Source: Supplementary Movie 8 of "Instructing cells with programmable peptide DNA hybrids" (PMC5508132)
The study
The authors attach peptides to alginate-coated glass through complementary DNA strands. A peptide can be displayed (ON) or taken off (OFF) by adding a soluble DNA strand that displaces it. They test how cultured cells respond to such changes.

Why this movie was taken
It follows neural stem cells, from newborn (P0) mouse spinal cord and grown as a neurosphere (a cluster of cells), on a surface that had displayed IKVAV, a short peptide from laminin-1. The label "IKVAV OFF" means the peptide has been removed. Single panel, phase contrast, no fluorescent marker, 20x lens, Nikon BioStation. The printed clock runs from 15:00 to 49:00, read as hours:minutes, matching the stated total of 34 h; what its zero refers to is not stated. The caption gives one image every 4 min, but the number of distinct frames fits about 6 min better, so the interval is unsure. Scale bar 20 µm.

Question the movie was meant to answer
What do the neurosphere and its cells do, in shape and position, after the IKVAV signal is removed, and over what time?

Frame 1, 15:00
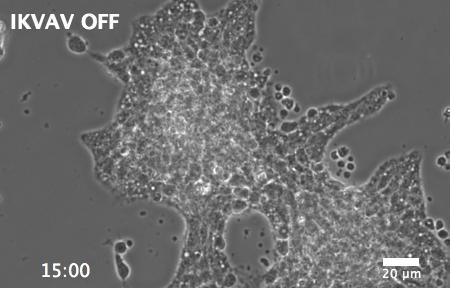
Neural stem cells from newborn spinal cord grow as neurospheres, clusters of stem and progenitor cells held together by cell-cell junctions, N-cadherin prominent among them in other work. Their shape reflects a contest: adhesion to the substrate pulls cells outward, while cohesion and actomyosin tension pull them into a ball. Alginate offers cells little to grip, so the displayed IKVAV peptide should supply much of the anchorage, probably through β1 integrins and other laminin receptors. The experiment removes that ligand and asks whether the cells let go and regroup, and how quickly.

At 15:00 the label says the peptide is already off, yet the cells remain largely spread. They form a broad, cohesive sheet with pointed corners and a long multicellular arm reaching over bare surface. The thicker, bright-textured interiors of two masses, where single cells are hard to resolve, probably mark piled-up cells. Strands of cells join these masses around a cell-free gap, and their smooth, concave edges suggest a sheet under tension between anchored points. Small rounded bodies along the margin may be loosely attached cells or dying fragments. Remaining adhesion could reflect slow detachment, leftover peptide or matrix the cells secreted themselves; this frame cannot distinguish these.

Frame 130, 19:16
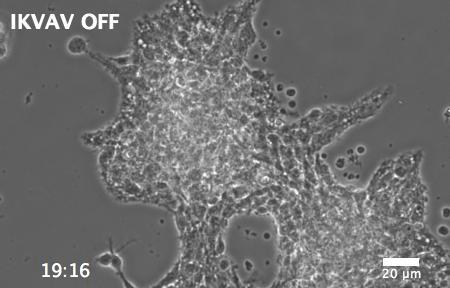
The cells are starting to rearrange under tension without yet pulling back into a ball: after more than four hours the colony keeps its main outline, its cell-free gap and its long arm. Retreat is local and gradual. At the left corner, the broad, pointed margin thins to a narrow finger as the sheet beside it withdraws, as expected if a few grips hold at the tip while contractile, probably actomyosin-driven, cells pull the rest inward.

Between the two thick masses, individual cells become easier to resolve and form elongated files running from one mass to the other. Tension between the masses could align them this way, though migration along the bridge or thinning of the layer could contribute.

The isolated cells below the colony extend fine processes onto open surface. These cells can therefore still put out protrusions, and perhaps find some foothold, so loss of IKVAV has not simply released every cell at once.

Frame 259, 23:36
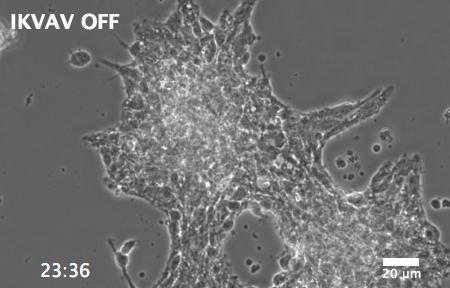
The colony is pulling in between fixed points rather than shrinking evenly, which supports the tension reading. The lower-left lobe withdraws, and the bulging margin above the long arm draws into a smooth concave curve ending in a spike. Meanwhile, the left corner and the arm's tip barely move. These tips probably keep the last firm adhesions while contractile cells behind them shorten the edge. The arm resolves into two taut-looking parallel strands, and the upper rim breaks into separate points with cell bodies now distinguishable, as if cells there round up or the layer loosens.

Cell-cell contacts can also give way: the rounded cell tethered to the upper-left process stays near it for hours, then sits apart from it by 23:36. Failed adhesion or active departure would look alike.

The cells below the colony give up most of their fan of fine processes but keep one short process and one long one, so protrusion declines before anchorage is lost. Both thick masses persist, and the gap between them reshapes without closing: after more than eight recorded hours, regrouping remains slow and incomplete.

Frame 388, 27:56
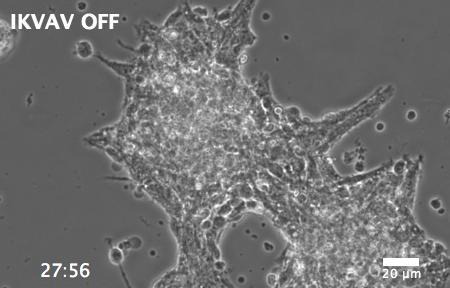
The colony keeps contracting between its surviving anchors, and the pull quickens after about 26:00. The lower-left lobe collapses into a nearly straight edge, leaving a thin needle of cell whose tip lies near the lobe's former corner. This is probably a retraction fibre, still stuck where the cell body let go. On the right-hand mass, the margin beside the peak draws into a taut, dark strand, consistent with contractile cells lining a poorly attached edge. The arm's two strands merge into one narrower cord and the bridge thins, yet the left corner and arm tip hold.

Rounded cells now stand out along the top of the gap and at the arm's base, suggesting that marginal cells lose spread area before the masses merge. The two isolated cells below the colony have different fates. One rounds up but keeps a long tail. The other turns granular after 24:00 and swells by about 26:30 into a pale, balloon-like body with dark fragments, so it is probably dying with a leaking membrane. Lost anchorage may contribute, but the movie cannot show the cause, and this cell cannot be counted as simple rounding.

The rounded cell at the upper-left process sits at its tip again, so its earlier separation was not a lasting detachment.

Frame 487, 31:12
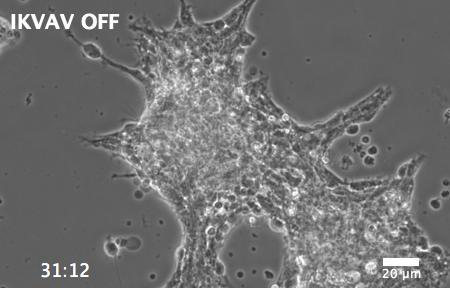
The colony keeps contracting into a compact body held by fewer, narrower anchors. The left margin draws inward by roughly 12 µm, faster toward the end, and leaves the left corner as a long finger whose tip has hardly moved. The upper rim likewise deepens into scallops between discrete spikes. The arm's tip also holds while its base narrows, so loss of spreading is concentrated between the last adhesions, as expected when cortical tension outpulls weak footholds.

Elongated cells in the bridge still lie in diagonal files toward the right-hand mass, and small, rounded cells crowd above the gap, which stays open. Cohesion is therefore packing cells without yet uniting the masses.

The rounded cell at the upper left becomes a spindle joined to the colony by one process, with another pointing outward. Its body shifts inward after 30:40 while the outer tip stays near its former edge, so it is probably being pulled in against a remaining grip, though new outgrowth is possible. Below the colony, the isolated cell's tail fades to a faint thread, suggesting further loss of attachment.

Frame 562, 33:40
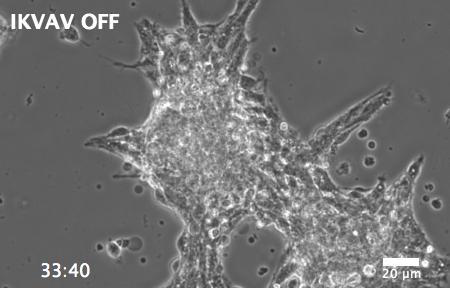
The colony keeps compacting, but it now all but lets one cell go. The spindle cell at the upper left reverses its inward shift and moves its body outward by roughly 15 µm while the process joining it to the colony thins, leaving only a faint, interrupted thread by 33:20-33:40. The cell ends up compact and nearly separate, and the colony's side is left as a tapered stump. Because its outward shift begins well before the link fails, traction from its outer process is more likely than simple recoil, so some foothold remains without IKVAV.

On the thick mass's side facing the arm, cells become distinct as short, side-by-side ridges, probably because the margin contracts and cells bunch up against the denser core. The arm straightens into a taper and the taut strand beside the right-hand peak breaks into separate cells along a scalloped edge, yet the tips of both arm and peak hold. The left finger shortens slightly, suggesting its anchor is beginning to slip. The gap stays open, so the masses still have not merged.

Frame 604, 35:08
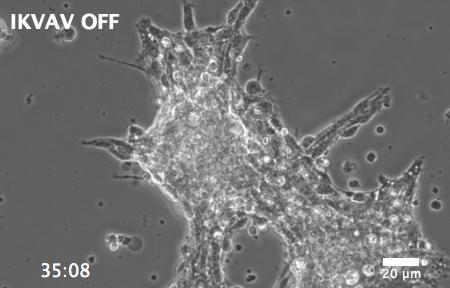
The thick mass is compacting into a steeper, more ball-like core, which begins to separate in height from the flatter cells around it. The short ridges on its arm-facing side give way to a continuous bright boundary, first clear around 34:24-34:36 and longer by 35:08. In phase contrast such a rim probably marks a step in thickness, as expected if cohesion and cortical tension pull core cells together. Its lower-left margin also becomes a smoother, brighter edge.

Outside this boundary, cells lose their spread area one by one. The flattened cell on the upper-right shoulder rounds up by about 34:24 but keeps a thin fibre outward, and another rounded cell bulges at the arm's base. Below the colony, the isolated round cell breaks up into small bright bodies, perhaps blebbing or dying.

The stump left by the departed cell extends as a thin, straight process along its former faint thread, so protrusion continues. The left finger's tip sits no farther in, so I called its anchor's slipping too soon. The gap remains open.

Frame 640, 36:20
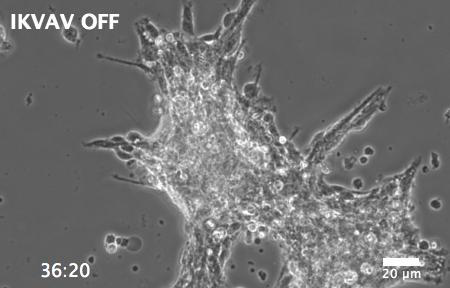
The thick mass keeps drawing in at its edges, but its surface is more mobile than I suggested. The bright boundary facing the arm does not tighten into a smooth ball. From about 35:40 a rounded bulge swells at its lower end, and by 36:20 that stretch is a lumpy row of cells. Core cells are probably still shuffling past one another as they pack.

At the left finger, several plump, oval cells now sit behind a tip that holds, so cells probably lose spread area first where the pull is greatest. Just below, the colony margin pulls in while the tip of a thin process stays put, leaving it taut, as a retraction fibre would be. The arm likewise slims around a fixed tip, and the edge leading to the right-hand peak smooths back into a taut curve.

Rounding is not strictly one-way: the shoulder cell looks angular near 35:40, then round again. Rounded cells crowd the top of the gap, which stays open.

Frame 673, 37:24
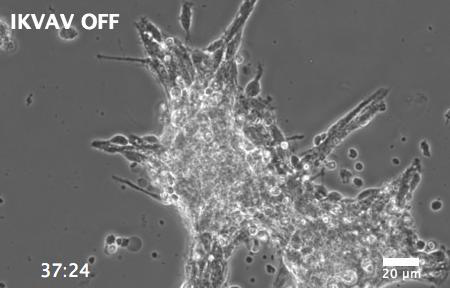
The thick core is drawing down from the colony's upper rim. Cells left between it and the rim's anchors now stand out as elongated files converging on those anchors, as expected if tension aligns them once piled-up neighbours move inward, though thinning alone could also expose them. The spindle cell on the middle spike keeps its body in place while the rim behind it recedes, leaving a thin tail as its main visible link to the colony.

The left finger's tip moves back and forth by several micrometres, in by 36:36, out again by 36:48, and ends roughly 5 µm inward. Its long-held anchor therefore seems to slip and regrip rather than hold rigidly. The two thin processes on that side keep their tips, so grip still differs from site to site.

Beside the right-hand peak, the taut edge breaks into plump, oval cells again, so its tightening and loosening is reversible. A cell also bulges from the arm's narrowing base, while the shoulder cell changes from round to flask-shaped with a thicker outward process, evidence of continuing shape control. The gap remains open.

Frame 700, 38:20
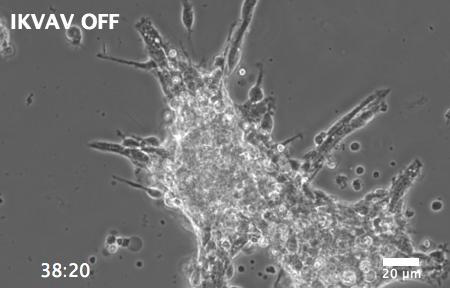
The colony pulls harder inward at its top, and the thick core rounds up there. The neck above the core narrows, and the files between the upper anchors give way to a bright, concave rim by 37:52 that breaks up again by 38:20, so the files were a passing stage. From about 38:00 a bright point forms on the core's left side, and a curved boundary then spreads from it across the core's upper part, as expected if tension draws packed cells into a dome.

Anchors persist as their bases thin: the arm's tip holds and the upper-right spike slims to nearly one cell. The left finger's tip is no farther in and its cells separate into prongs, so its earlier slip was limited. The thin process below gains an oval body near its base by 37:52, making it a cell's process rather than a simple retraction fibre.

The edge beside the right-hand peak tightens again while the peak's tip stays put, and the gap stays open.

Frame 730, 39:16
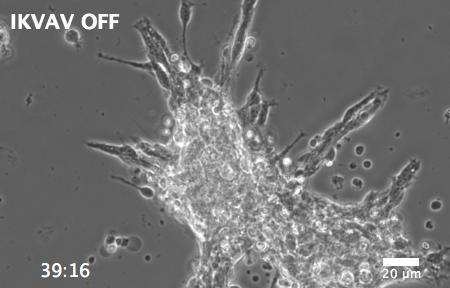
The core keeps packing inward, and its boundary is now sharpest toward the shoulder. The curved edge across its upper part fades after 38:28, so I made too much of that dome. A bright line instead lengthens down the shoulder side and is continuous by about 39:08, probably marking a step in thickness as core cells draw away from the flatter margin.

That withdrawal exposes marginal cells individually. The shoulder patch resolves into the flask-shaped cell and slimmer neighbours with outward tips still in place, while rounded cells below it become very bright by 39:08, suggesting rounding and lifting.

At the lower left, the cell with the thin process moves its body outward by about 4 µm while its tip holds, and its link to the colony nearly disappears. Traction toward the tip could be overcoming cell-cell adhesion, as in the earlier departure. The middle-spike cell also shifts outward but keeps a thicker connecting process. The left finger's prongs regroup into one wedge, so their splitting was reversible. The arm's tip holds, and the gap remains open.

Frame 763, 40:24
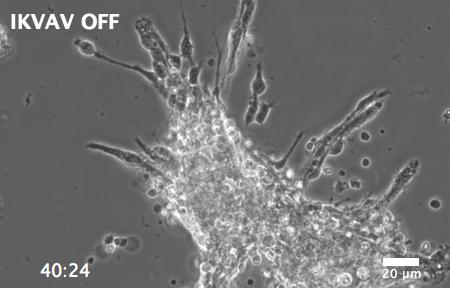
The colony's continued inward pull now overcomes cell-cell junctions at the shoulder, and a group of three cells is left behind. Their bases meet the receding rim around 39:40, and a gap opens by 40:04 and widens, while the flask-shaped cell's body moves outward by roughly 8 µm. The group probably combines its own traction with surviving footholds. The upper-right spike also tapers to a faint link.

Reattachment happens too: the upper-left process lengthens, reaches the cell that left at 33:40 by about 40:00, and that cell's body is drawn about 10 µm inward. Separation is therefore reversible, presumably through renewed junctions or filopodial capture.

Two cells I described as moving outward reverse. The lower-left cell loses its long process between 39:40 and 40:04 and rounds up beside the colony, suggesting that its anchor failed. The middle-spike cell's body travels about 19 µm inward, leaving a thin process still extended outward. The visible part of the gap shrinks to a small opening.

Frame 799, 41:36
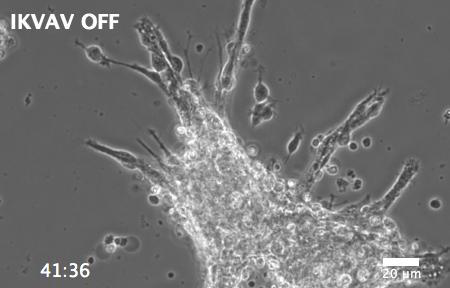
The colony concentrates its upward pull onto the upper-left cluster, probably because that cluster still grips while anchors beside it lose their load. The neck below it narrows by roughly a third, and its shoulder-side edge draws into a long, straight line from about 40:48. Two cells behind the cluster's tip round up. The middle-spike cell's body disappears into the rim, leaving only thin processes, and bodies beside the left finger withdraw likewise while its tip holds.

Between the shoulder and the arm, another cell escapes. Its outer tip stays near its starting place while its body shortens toward it by some 13 µm, breaking free by about 41:12 and trailing a thin tail, so traction probably again beats cell-cell adhesion.

The three stranded cells pack into a tighter cluster, showing that cohesion works in small groups too. One puts out a thin thread toward the colony around 40:36-40:48, but no lasting reconnection follows. The upper-left cell is drawn inward another 6 µm, keeping a short outer tail.

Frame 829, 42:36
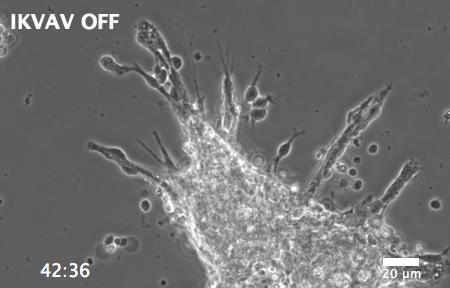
The colony loses one of its main anchors and the tension it was carrying is released abruptly. The upper-right spike still reaches out of view at 42:24, but only 4 min later, at 42:28, its end has let go, and by 42:36 it lies a further 20 µm or so inward. Earlier changes took hours, so this is probably recoil of a stretched, contractile strand once its last adhesion failed. Fine threads fan out ahead of its blunt front, as retraction fibres would, and its base meets the colony's rim.

Other anchors thin without failing. The left finger and arm keep their tips while their bases narrow, and the upper-left cluster opens between its rounded cells. The upper-left cell loses its outer tail and is drawn about 9 µm inward.

The cell that escaped beside the arm reaches the rim with its inner process by about 42:28. Its body shifts inward roughly 7 µm while its outer tip holds, so it is probably being recaptured. The stranded trio resolves into three bodies, so its tighter packing did not last.

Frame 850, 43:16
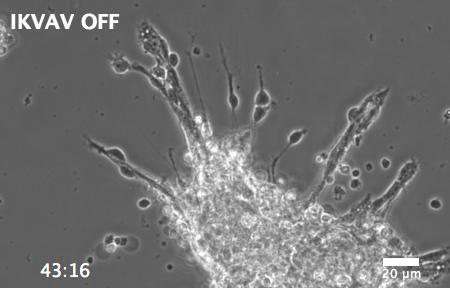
The released strand's material is absorbed into the colony. By about 42:52 most of it has collapsed into the rim, where it broadens the neck and breaks up the long, straight shoulder edge. One cell stays outside as a spindle. Its outer process remains extended and its body shifts inward only about 5 µm, so I overstated the loss of this anchor: at least one cell probably kept its grip.

The stranded trio also sorts itself by position. Its innermost cell leaves after 42:52, travels roughly 12 µm inward and meets the rim by 43:12. The other two stay out, connected by a thin thread, presumably pulled through renewed cell-cell contact. In contrast, the cell beside the arm reverses what I called recapture: its body moves about 9 µm outward, stretching its inner process without breaking it.

The upper-left cell rounds up with fine spikes, either filopodia or retraction fibres, as it is drawn closer. Of the two short left-side processes, only one thin remnant is clear, while the arm's tip holds.

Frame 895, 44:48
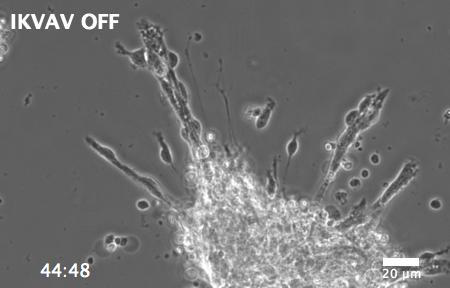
The colony keeps drawing inward, and cells at its rim now travel both ways along thin processes. The spindle cell left from the released strand slides its body about 25 µm inward and disappears into the rim around 44:32-44:48. Its process stays out, with a retracted tip, so body transport outpaces loss of the outer grip. In contrast, what I called a thin remnant on the left gains a spindle-shaped body after 44:04 that sits outside the rim, so it was a living cell's process, and traction probably carries the cell out.

The cell beside the arm meets a second process in a Y, which separates by 44:48 as a new spindle emerges at the rim. The stranded pair loses its long outer process by 43:32 and rounds up; one member looks lumpy at 44:48, perhaps blebbing.

The upper-left cell docks against the cluster around 44:20, then reaches outward again. Finger and arm tips hold while their bases thin, so anchorage still outlasts the links to the core.

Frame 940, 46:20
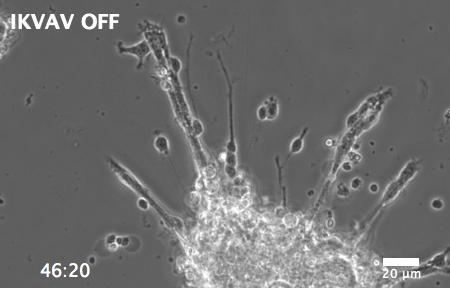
The colony is now winning against another long-held anchor: the left finger's tip creeps off from about 45:40 and ends roughly 17 µm farther in by 46:20. The strand stays straight as it slides, so its adhesions probably fail in succession rather than in one snap like the upper-right spike's.

The body's upper rim meanwhile recedes by some 15-20 µm, leaving three cell bodies lined up at the base of the middle process. They are probably uncovered by this retreat more than crawling out, but the process itself is active: after its earlier retraction, its tip grows back outward by roughly 8 µm between about 45:04 and 45:30. The right-hand peak keeps its tip while its base thins to a faint strand, and the arm still holds.

The lumpy member of the stranded pair stretches to the colony's rim around 45:16-45:32, then the pair recompacts, so I was too ready to suggest damage; renewed contact did not mature into lasting cohesion. The spindle at the rim stands out until about 45:48, then its body sinks into the colony, leaving its process outside. The left-side spindle travels about 8 µm farther outward by 45:20, trailing a thin inner thread, and then rounds up in place.

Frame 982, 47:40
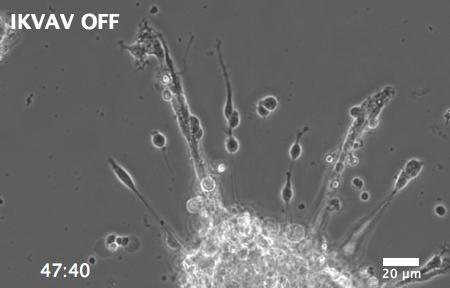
The colony keeps pulling in, but at its margin cell bodies now travel outward and leave it, so traction toward surviving grips beats cell-cell adhesion in several places. The three cells on the middle process separate from the rim by 46:44. Their bodies then move roughly 15-20 µm outward while the rim behind recedes by a similar distance, leaving only thin threads. Cells first exposed by the retreating rim are thus now leaving it actively.

The spindle that had sunk into the colony re-emerges from about 46:44 and trails a thin inner process. It meets the cell beside the arm in a Y; its free branch shortens after 47:16, leaving the two joined end to end.

The left finger's tip stops slipping. Its cells sort into an outer spindle and a body near the rim, joined by a thread, so its anchor still held or regripped. The arm and right-hand peak also keep their tips as their bases fade, and the peak's cells become plump. The colony's brighter, poorly resolved upper part probably reflects continued thickening.

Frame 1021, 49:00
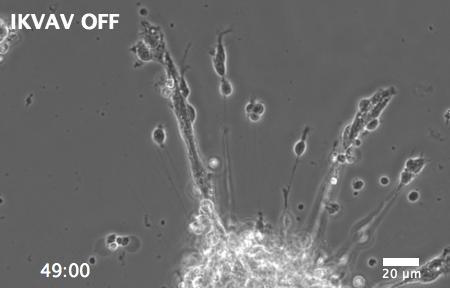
The colony finally pulls its left finger free, yet cells in front of it keep crawling out, so at the end some cells contract inward while others move away. The finger still reaches out at 48:00 but by 48:04 has collapsed some 40 µm to the rim, where its last body disappears by about 48:16. My suggested regrip was therefore brief, and stored tension probably drove this recoil.

The chain on the middle process travels about 30 µm outward, accelerating after about 48:20, and its tip sprouts a fresh branch. This supports active traction. A body also emerges along the thin process beside the upper-left cluster, while a new short protrusion grows from the rim.

Near the arm, the inner cell of the joined pair sinks about 15 µm inward and fades, probably lifting out of focus with the thickening colony. Its outer process stays put, linked by a thread. The stranded pair shows extra lobes only at 49:00, so division and blebbing are indistinguishable.

The rim recedes several micrometres while the arm and peak tips hold. Over 34 h, removing IKVAV is followed by slow, uneven compaction, without complete detachment or loss of motility.

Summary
Neural stem cells hold their shape through a contest between grip on the surface, cell-cell cohesion and, presumably, actomyosin tension. With IKVAV off, cohesion and tension slowly won. At 15:00 the cells formed a broad, pointed sheet with two thick masses around a gap. Cells covered about 57% of the field and still about 56% near 27:00, because early retreat was local, between fixed tips. Cover then fell to about 45% by 39:30, as the sheet narrowed to a core with spikes, and to 25% at 49:00. By 43:16 a single thick body filled the gap's former place, and its upper rim had receded more than 100 µm by the end.

Anchors failed unevenly. The upper-right spike (42:24-42:28) and the left finger (48:00-48:04) each recoiled within one 4-min step, whereas the tips of the arm and right-hand peak held throughout, as did the upper-left cluster's tip once it became distinct near 31:12. Cells also moved outward, and some rejoined, so the response was compaction with continuing motility. Two isolated cells below the colony broke down, probably dying.

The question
After IKVAV removal the neurosphere compacts from a spread sheet into a thick body, drawing out its remaining attachments into thin strands (15:00, 33:40, 43:16, 49:00). Retraction is local by 19:16, pronounced by 33:40 and still running at 49:00. Single cells round up, are pulled in, or separate as spindles, and some migrate outward late. The clock's zero is unstated, so the delay after removal is unknown. This movie has no IKVAV-ON comparison, but companion movies of other neurospheres support a role for the peptide: with IKVAV on, cover stays at 93-97% (clock 30:00-48:32), while a second neurosphere after removal falls from about 82% to 59% over 34 h. Pace and extent thus vary between neurospheres. The fields are not matched, and part of this colony lies outside the field, so neither full rounding nor total area can be measured.

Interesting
1. The arm and peak tips stay within a few micrometres for 34 h without displayed IKVAV. Cells may grip matrix they secreted, residual peptide or adsorbed serum proteins, if present. Persistence is certain; its cause is not. Test by staining laminin and fibronectin, measuring labelled leftover peptide and blocking β1 integrin, which IKVAV engages in other work (PMC5829305).

2. While the body compacts, the middle process regrows (45:04-45:30), and a chain of cells on it then crawls about 35 µm outward (46:56-49:00) and branches at its tip. Outward traction is fairly sure; a change of fate is a guess. Tracking cells with Sox2, doublecortin, GFAP and Olig2 staining afterward would test whether leavers are differentiating.

3. The body gathers toward one side of the field, and tips release in sudden recoils. The unseen side may be better anchored, so the colony moves as weaker anchors fail. The shift is clear, but its cause is uncertain. Wider-field traction microscopy, laser cutting of single strands and blebbistatin would separate tension from uneven adhesion.

